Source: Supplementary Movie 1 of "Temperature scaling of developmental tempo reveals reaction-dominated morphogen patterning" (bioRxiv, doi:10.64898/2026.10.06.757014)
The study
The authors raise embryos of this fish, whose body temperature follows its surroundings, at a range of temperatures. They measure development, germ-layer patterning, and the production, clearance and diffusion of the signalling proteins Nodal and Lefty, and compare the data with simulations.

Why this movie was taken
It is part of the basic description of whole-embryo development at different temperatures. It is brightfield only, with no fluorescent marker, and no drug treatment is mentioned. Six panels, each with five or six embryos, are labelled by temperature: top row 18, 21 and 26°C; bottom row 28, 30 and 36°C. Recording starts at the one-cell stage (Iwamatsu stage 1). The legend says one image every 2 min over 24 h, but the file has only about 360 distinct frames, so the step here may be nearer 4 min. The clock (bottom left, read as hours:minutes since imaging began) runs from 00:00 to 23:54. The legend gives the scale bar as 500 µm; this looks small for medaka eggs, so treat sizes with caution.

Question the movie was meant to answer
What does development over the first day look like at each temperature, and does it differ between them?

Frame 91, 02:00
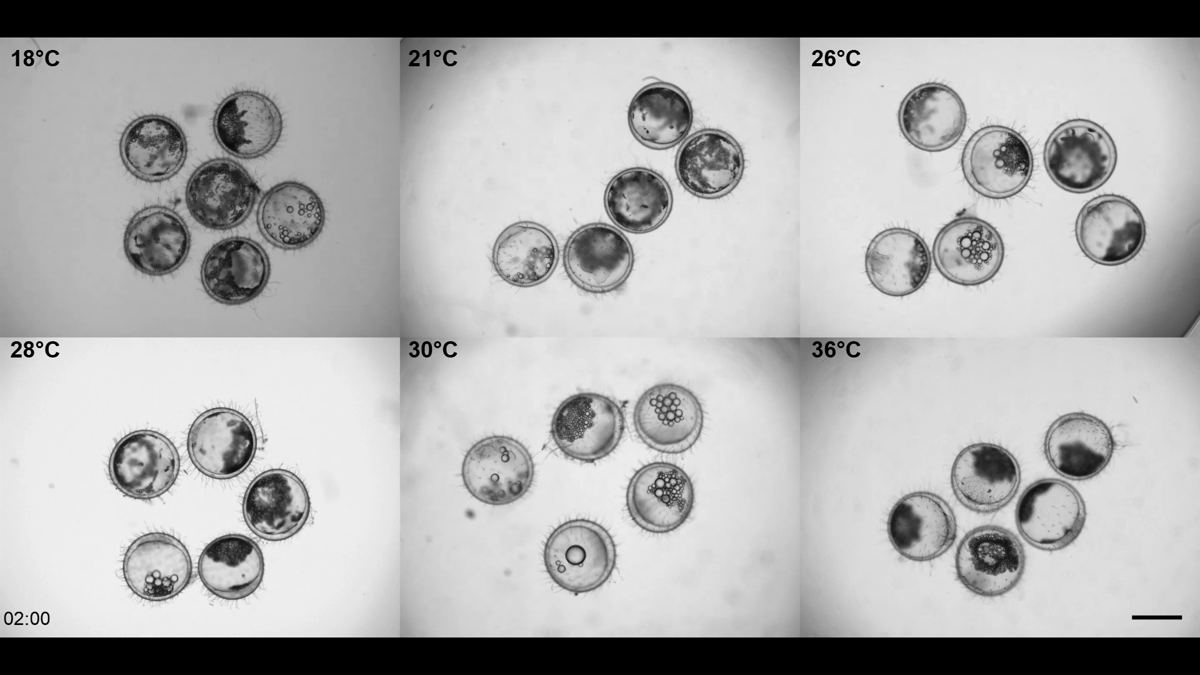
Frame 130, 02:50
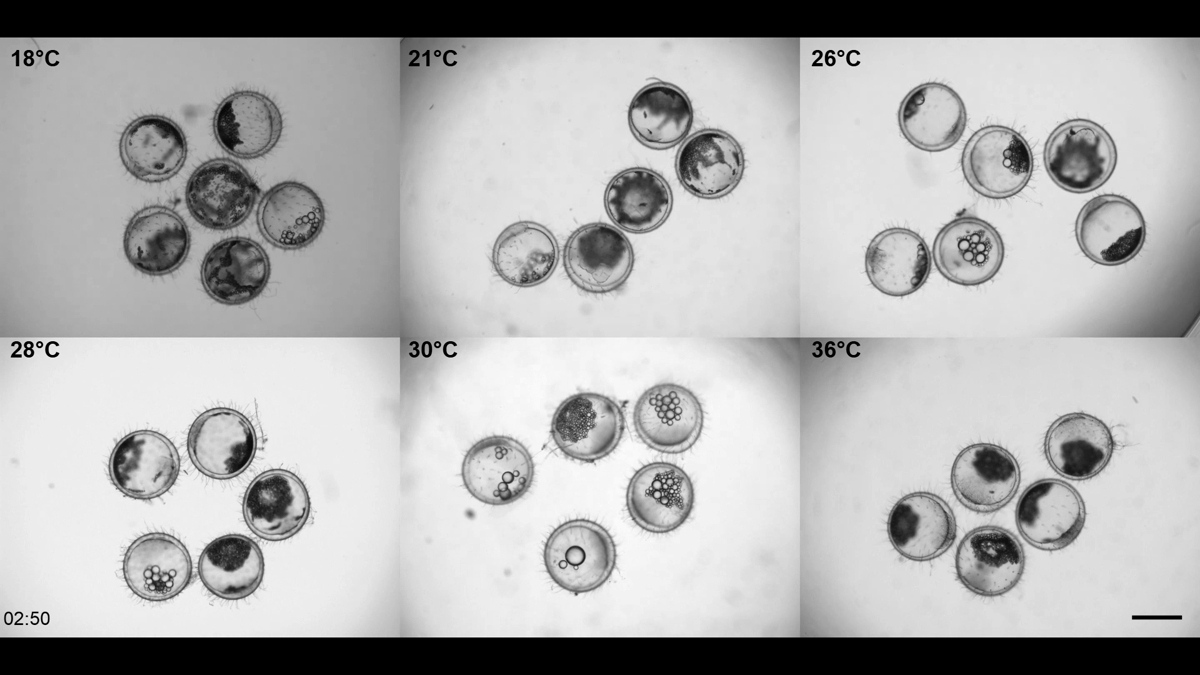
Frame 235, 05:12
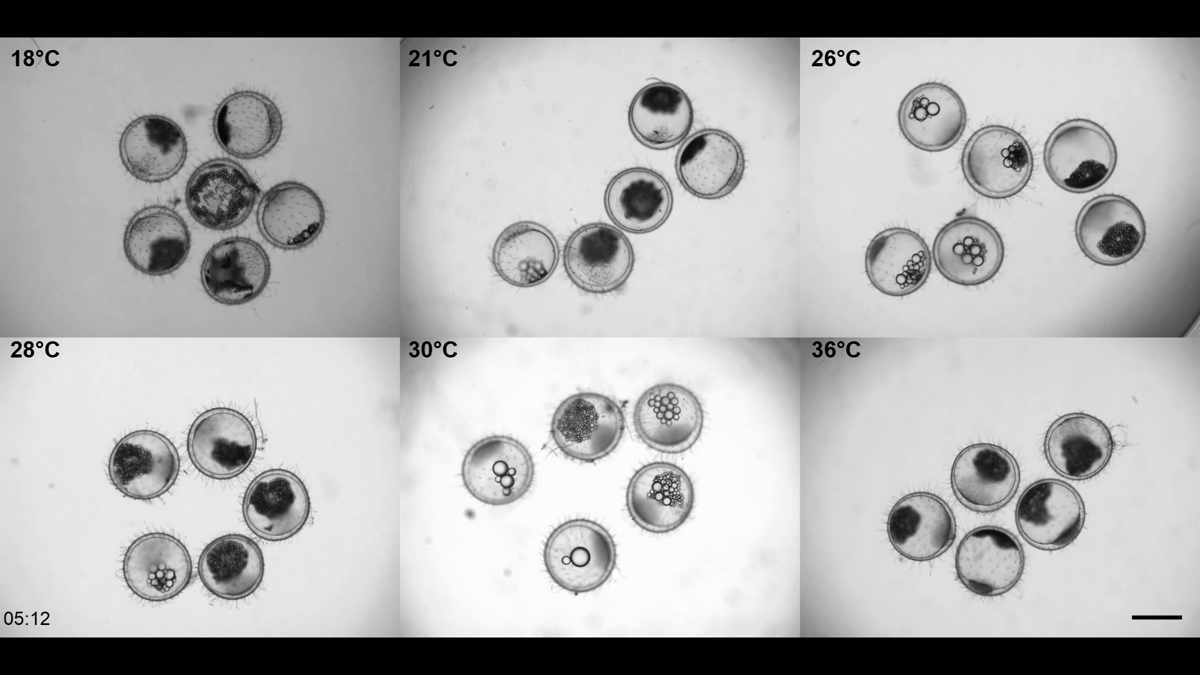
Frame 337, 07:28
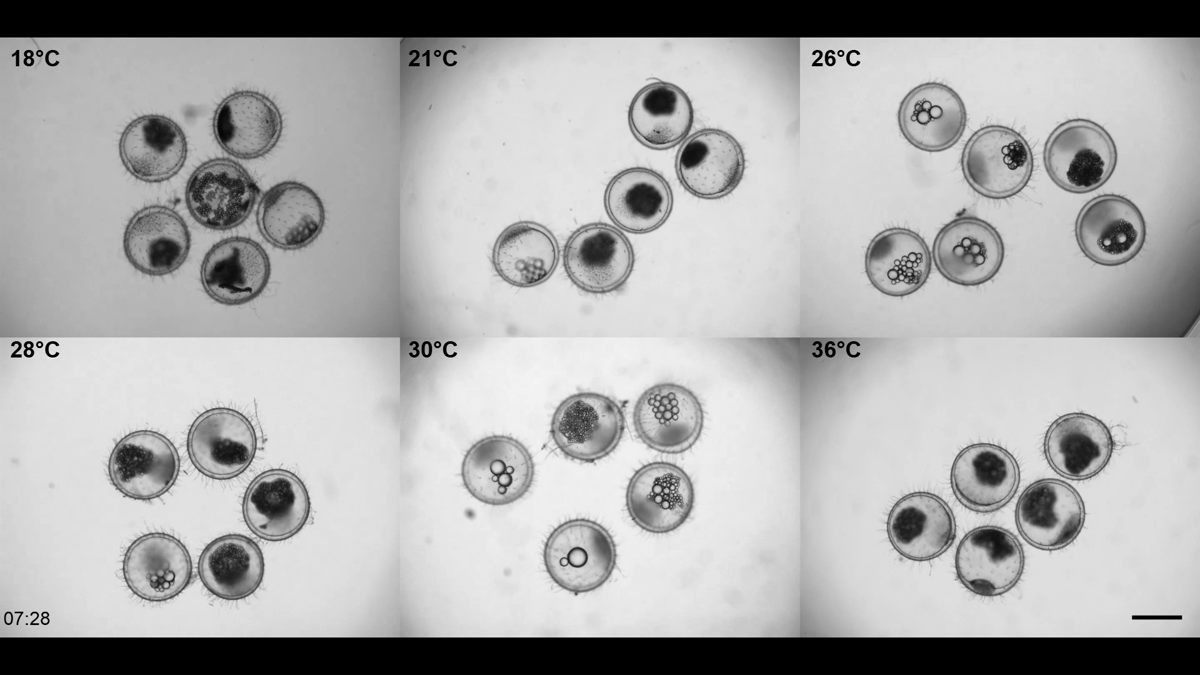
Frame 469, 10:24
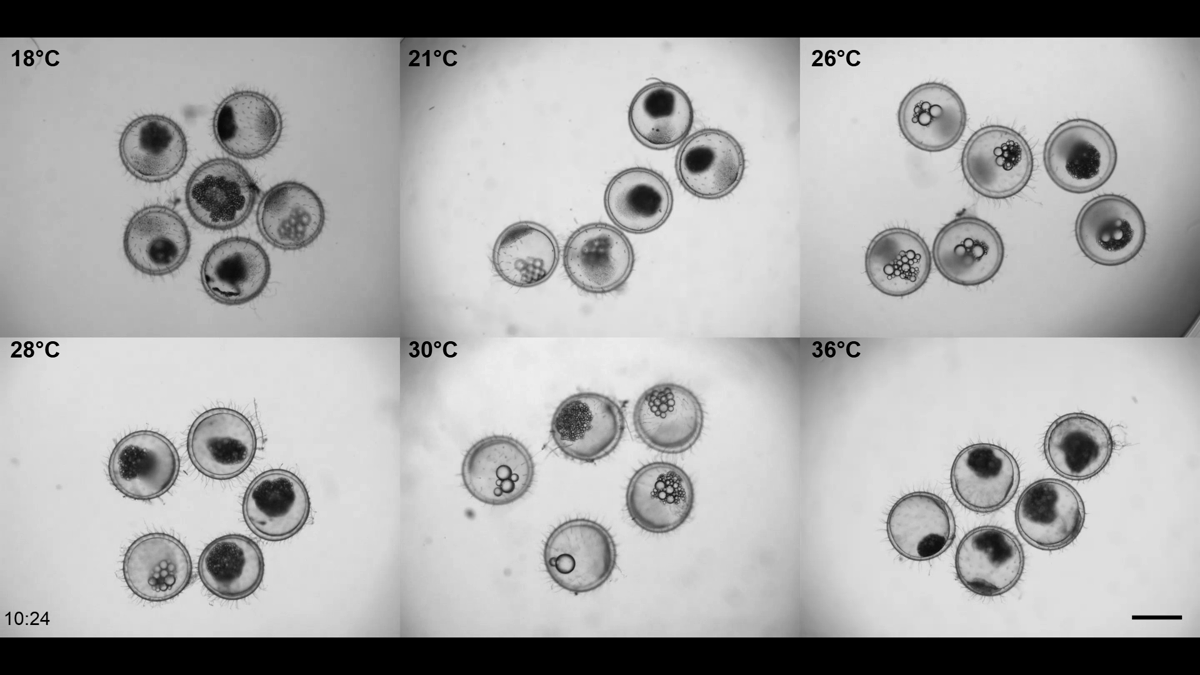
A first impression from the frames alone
Temperature may not rescale all phases equally: cleavage keeps speeding up to 36°C, while turning and axis formation gain less. Note times give a fine cell mesh at about 01:50 (36°C) and 04:00 (26°C), a ratio near 2.2. First turning is about 09:15 versus 14:00 (near 1.5), and first axis about 14:35 versus 22:56 (near 1.6). In contrast, the axis-to-turning ratio stays close to 1.6–1.7 at 26, 28, 30 and 36°C. So the later phases appear to scale together, while early maternal cleavage responds more strongly at the hot end. Inference: once zygotic transcription and cell movements set the pace, a different step limits speed at 36°C. Few eggs, unknown time of fertilisation and different viewing angles make these ratios rough.

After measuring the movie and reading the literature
Faster cleavage at 36°C is not clearly shown
Measured from the rhythm of surface change in early medaka embryos, cleavage at 36°C runs about 1.5-1.6 times faster than at 26°C, close to the 1.5-fold gain in first turning, so the suggested 2.2-fold gain in cleavage probably comes from uneven starting ages and viewing angles.

First, what could not be tested: fertilisation time, true egg temperature and cell division itself (there is no nuclear marker) are unknown, and two sensitivity controls came out poorly.

The claim was that medaka cleavage keeps accelerating to 36°C while turning and axis formation gain less. The late half holds. Turning begins at a median of 14.3 h at 26°C (6 of 6 embryos), 11.3 h at 28°C (5 of 5), 10.2 h at 30°C (5 of 5) and about 9.5 h at 36°C (3 of 5). A visible axis follows in the same order. Both give a 26-to-36 ratio near 1.5.

The early half is weak. The reader timed when a fine cell mesh is seen in one embryo per temperature. In the 26°C example the cells lie behind oil droplets until about 2:50 and are already fine at 3:27-3:43. Some embryos elsewhere in the movie start with droplets already gathered, so ages at frame 1 differ, and the same group reports correcting for start age. Correcting visibility alone still leaves 1.9-2.0, so a start-age difference must be assumed, not shown.

A rhythm needs no zero time. Periodograms of surface change give 33.5 min at 26°C (5 of 6 embryos at 29.5-34), 26.5 min at 28°C (strongest in 3 of 5) and 22.5 min at 36°C (4 of 5 at 21-24). Cleavage over turning gives a ratio of ratios of 1.01 for 26/36 (0.89-1.20) and 1.01 for 28/36 (0.87-1.28); using only the axis-forming 36°C embryos raises these to about 1.06.

Evidence against my reading: at 30/36 the ratio of ratios is 1.27 (0.97-1.62), because the 30°C period is undecided. Analysis window shifts 26°C over 33-38 and 36°C over 22-25 min. The late-window control loses the peak but not much power at 26°C. Cycles below 17 min are poorly recovered. A cleavage excess of 20-28% therefore remains possible; a 2.2-fold one is unlikely, since it would need a 15 min cycle and leave the 22.5 min peak unexplained.

The proposed cause, a new limiting step at genome activation, is untested here; in medaka transcription begins by the 64-cell stage, about when the mesh becomes fine. The source paper already plots the overall hot plateau (Fig. S1a), as does PMC10703695. Two of five 36°C embryos fail, so 36°C is stressful. What is left is a modest suggestion that cleavage levels off at 36°C too.

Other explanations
1. Cleavage truly gains more at the hot end. FOR: mesh timing; 30/36 excess; intervals allow ~20% (26°C) to ~28% (28°C). AGAINST: a 2.2 ratio needs a ~15 min cycle at 36°C, but the only strong peak is 22.5 (power 0.061 against 0.004-0.005 at 15 min). Caution: the method barely recovers cycles below ~17 min. A modest excess: ~15%; a full 2.2-fold gain: ~4%.
2. The rhythm is contraction, focus or temperature control rather than cleavage. AGAINST: period falls with temperature, half-period peaks, no rhythm in an empty background patch, and 33.5 min fits the ~35 min cycle I know from standard staging at 26°C (not opened here). FOR: late-window power falls only modestly; zebrafish control failed. ~10%.
3. Only the first hour (droplet gathering, first cleavage) scales differently. Cannot be tested without fertilisation time. ~10%.
4. Heat damage delays late phases at 36°C. 2 of 5 embryos fail; those were excluded from turning, but hidden stress in the other 3 is untested.
Rivals overlap, so figures do not sum to one.

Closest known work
NEAREST: PMC10703695 (opened; same group). Medaka 18-36°C, one rate per temperature, 77 kJ/mol, rate stops rising when hot, partial arrest in blastula at the two coldest temperatures, start ages corrected. Same: hot plateau. Left as new: only the cleavage period set beside turning. Its Extended Data Fig. 4 (age against time) was not viewed and may bear on this.
PMC8377445 (opened): frog and fly intervals have different activation energies; rates fall below Arrhenius at extremes. Differs: not fish; frog cleavages ~62 kJ/mol, in a range of 57-96.
PMC12394406 (opened): early cell cycle in frog, zebrafish and others ~75 kJ/mol, departing from Arrhenius at high temperature; no medaka found by keyword.
PMC3131289 (opened): medaka cleavage loses synchrony from division 5 and transcription begins by the 64-cell stage. Same species, not a temperature study.
PMC4670008 (abstract only): uniform temperature scaling in fly.

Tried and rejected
- Control that failed: zebrafish in Movie 2 gave no clear ~15 min cycle at 4 min sampling.
- Control that was weak: doubling the speed of the 26°C panel gave only a shoulder at 17.5 min, and the 28°C panel gave no peak.
- Whole-embryo autocorrelation: consistent but weak at 26°C (null p 0.06) and 30°C (p 0.17); replaced by block spectra, a choice made after seeing this.
- Later window (3-6.5 h) at 36°C gave ~29 min in two embryos, so the period is not constant over time.
- 30°C period switches between 26.5 and 33.5.
- 18 and 21°C (about 65 and 57 min) never turn within 24 h; the 21°C late control also peaks near 55.
- Mesh cell counts not attempted at this resolution.

